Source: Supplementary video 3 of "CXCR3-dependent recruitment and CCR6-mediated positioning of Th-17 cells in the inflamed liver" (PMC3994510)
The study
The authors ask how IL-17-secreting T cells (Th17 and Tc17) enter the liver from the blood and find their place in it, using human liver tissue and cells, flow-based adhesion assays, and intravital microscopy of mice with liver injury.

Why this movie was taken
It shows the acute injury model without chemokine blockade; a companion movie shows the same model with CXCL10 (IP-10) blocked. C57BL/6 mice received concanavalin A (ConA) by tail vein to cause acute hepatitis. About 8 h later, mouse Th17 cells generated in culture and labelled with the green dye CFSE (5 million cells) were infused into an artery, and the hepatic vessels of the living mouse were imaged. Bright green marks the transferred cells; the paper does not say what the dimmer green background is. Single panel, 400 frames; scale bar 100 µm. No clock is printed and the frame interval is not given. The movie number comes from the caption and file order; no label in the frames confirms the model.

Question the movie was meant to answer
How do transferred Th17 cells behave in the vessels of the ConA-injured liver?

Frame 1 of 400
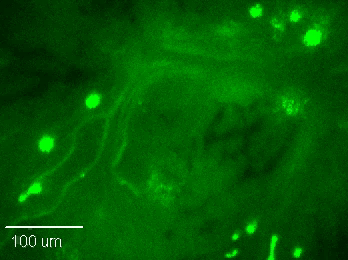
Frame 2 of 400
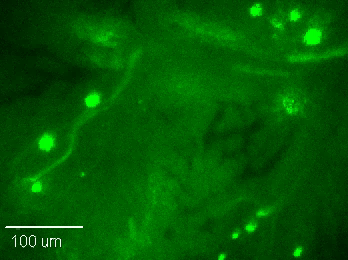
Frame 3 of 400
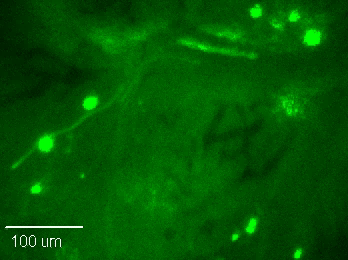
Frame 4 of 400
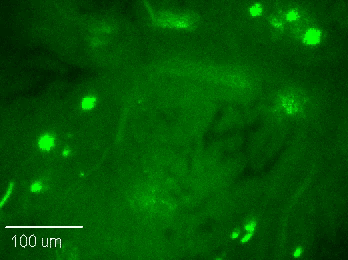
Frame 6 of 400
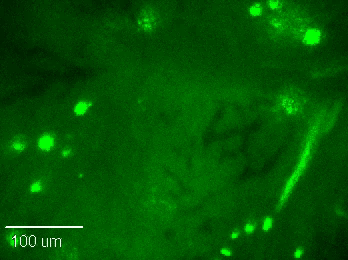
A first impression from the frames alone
Tiny bodies, smaller than the Th17 cells, creep slowly downstream while most whole cells are either stopped or swept past. The notes do not follow these bodies. The first is seen in frames 1-7, 13-23, 35, 46, 49 and 58. It shifts roughly 30 µm down and left over about 57 frames, or about 0.5 µm per frame, with a possible further position at frame 69. The second is seen at frames 69, 80, 83, 92 and 103. It moves roughly 40-45 µm in a similar direction and seems to slow from about 2 to under 1 µm per frame. At frame 83 a whole cell leaves a long track across the second body, yet the body is still creeping at frame 92. Both are only a few µm across. Slow, persistent movement in a route where cells cover over 100 µm per frame suggests wall contact rather than free flow. One guess is CFSE-containing debris carried by unlabelled crawling host cells such as neutrophils or monocytes. Others are Th17 fragments dragged along endothelium, or dim Th17 cells mostly out of focus. If host cells carry them, the label is reporting a second, unseen crawling population.

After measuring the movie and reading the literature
Tiny labelled specks creep along liver capillaries
In one movie of an inflamed mouse liver, three to five green specks smaller than the injected T cells creep downstream for tens of frames along small vessels that other cells cross in about one frame; what moves them was not tested.

What moves these specks was not tested and cannot be from this movie: it has one colour, no clock, no label for host cells and no debris control. What follows is mainly an observation.

Most infused Th17 cells in this ConA-injured liver are held or cross as streaks. The first reader noticed tiny bodies doing neither, and both are real. Body 1, detected in every frame from 1 to 66, creeps 0.58 µm per frame very evenly, slips about 20 µm around frames 64-69, then slows and is lost near frame 77. Body 2 covers 85 µm in frames 66-149, slowing overall with one re-acceleration. Three more segments follow, one probably body 2 reappearing beyond a held cell. Altogether there are five segments and three to five bodies. Three static specks measured the same way barely move, and drift is far too small to explain the tracks. The two last segments are weaker: they pause, and one steps back slightly.

All five segments go downstream, on or beside routes used by fast cells. I saw four crossings by streaks. In three the speck crept on; the fourth, at frame 66, falls within the slip of body 1. That leans toward flow drag at a sticky wall, though the slip seems to begin slightly earlier. The even speed of body 1 leans toward carriage by an unseen leukocyte. I favour drag, about one in two, against one in four for carriage.

The reader's contrast also needs correcting. One whole Th17 cell creeps about 60 µm before disappearing at frame 19, and one small body lies on its path at frame 18. It may be a shed piece or a new arrival.

Fig. 4C appears to be this field after frame 393, labelled 30 min. If recording began at infusion, the specks move at least 8-13 µm/min, and faster if the interval is shorter. Published microvessel patrolling is about 12 µm/min, so timing does not decide.

No clear case appears in the other three movies, which are poor tests. The paper's text read, Fig. 4 and supplement sort cells into adherent or free flowing and mention no specks. The nearest work opened, a patrolling-monocyte review (PMC5742122), describes whole cells creeping on vessel walls. What remains new is a handful of smaller labelled bodies doing something similar in ConA liver. Antibodies to Ly6G, CD11b and CD41, with a timed recording, would show whether they have carriers.

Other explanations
1. Labelled pieces carried by unlabelled crawling leukocytes: about 0.25. For: persistence and even speed of body 1; neutrophils reported to favour downstream. Against: the carrier is never seen; the slip of body 1 overlaps a passing cell; 0 of 5 segments go upstream, though monocytes patrol both ways; the speed fits only if the interval is near its upper limit.
2. Dim or out-of-focus whole Th17 cells: about 0.12. For: 1 whole cell creeps here. Against: FWHM 4.2-4.8 µm for bodies 1 and 2 against 3.5 µm for the smallest static speck; T cells are reported to prefer upstream.
3. Host particles not from the infusion (autofluorescent granules, platelets): about 0.12. Not excluded.
4. Drift, noise or wrongly joined specks: about 0.01 for bodies 1 and 2 (continuous kymographs; static controls). Higher for the slower segments and for the two inferred joins.

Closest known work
Nearest opened: PMC5742122 (passages), review of monocyte patrolling: about 12 µm/min in microvessels, with or against flow. Same: slow persistent motion along vessel walls. Differs: whole labelled cells. Left as new: few-µm CFSE specks doing this in ConA liver, 3-5 bodies, cause unknown.
PMC7527534 (passages), liver imaging review: iNKT cells crawl in sinusoids without directional bias; effector T cells crawl after docking on platelets. Whole cells, not specks.
PMC11496675 (passages): endothelial vesicles found on and inside immune cells; marrow, no creeping in sinusoids in the passages read.
PMC13419584 (passages, a check, preprint): anuclear neutrophil bodies move in lung capillaries at 0.12 µm/s. Larger neutrophil cell bodies, other organ.
PMC4460118 (abstract only): CD4 T-cell recruitment in ConA hepatitis. Not opened.
PMC7721910 and PMC1073691 could not be opened, so shed elongated neutrophil structures and iNKT patrolling were not compared at source.

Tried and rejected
Rejected: tissue drift, repeated frames, wrongly joined specks for bodies 1 and 2, a focus or field shift behind the slip of body 1 (steady drift and sharpness). Withdrawn from my first version: that passing cells never disturb the specks; one of four crossings seen falls in a slip. Could not be run: host-cell labels, debris control, frame timing.

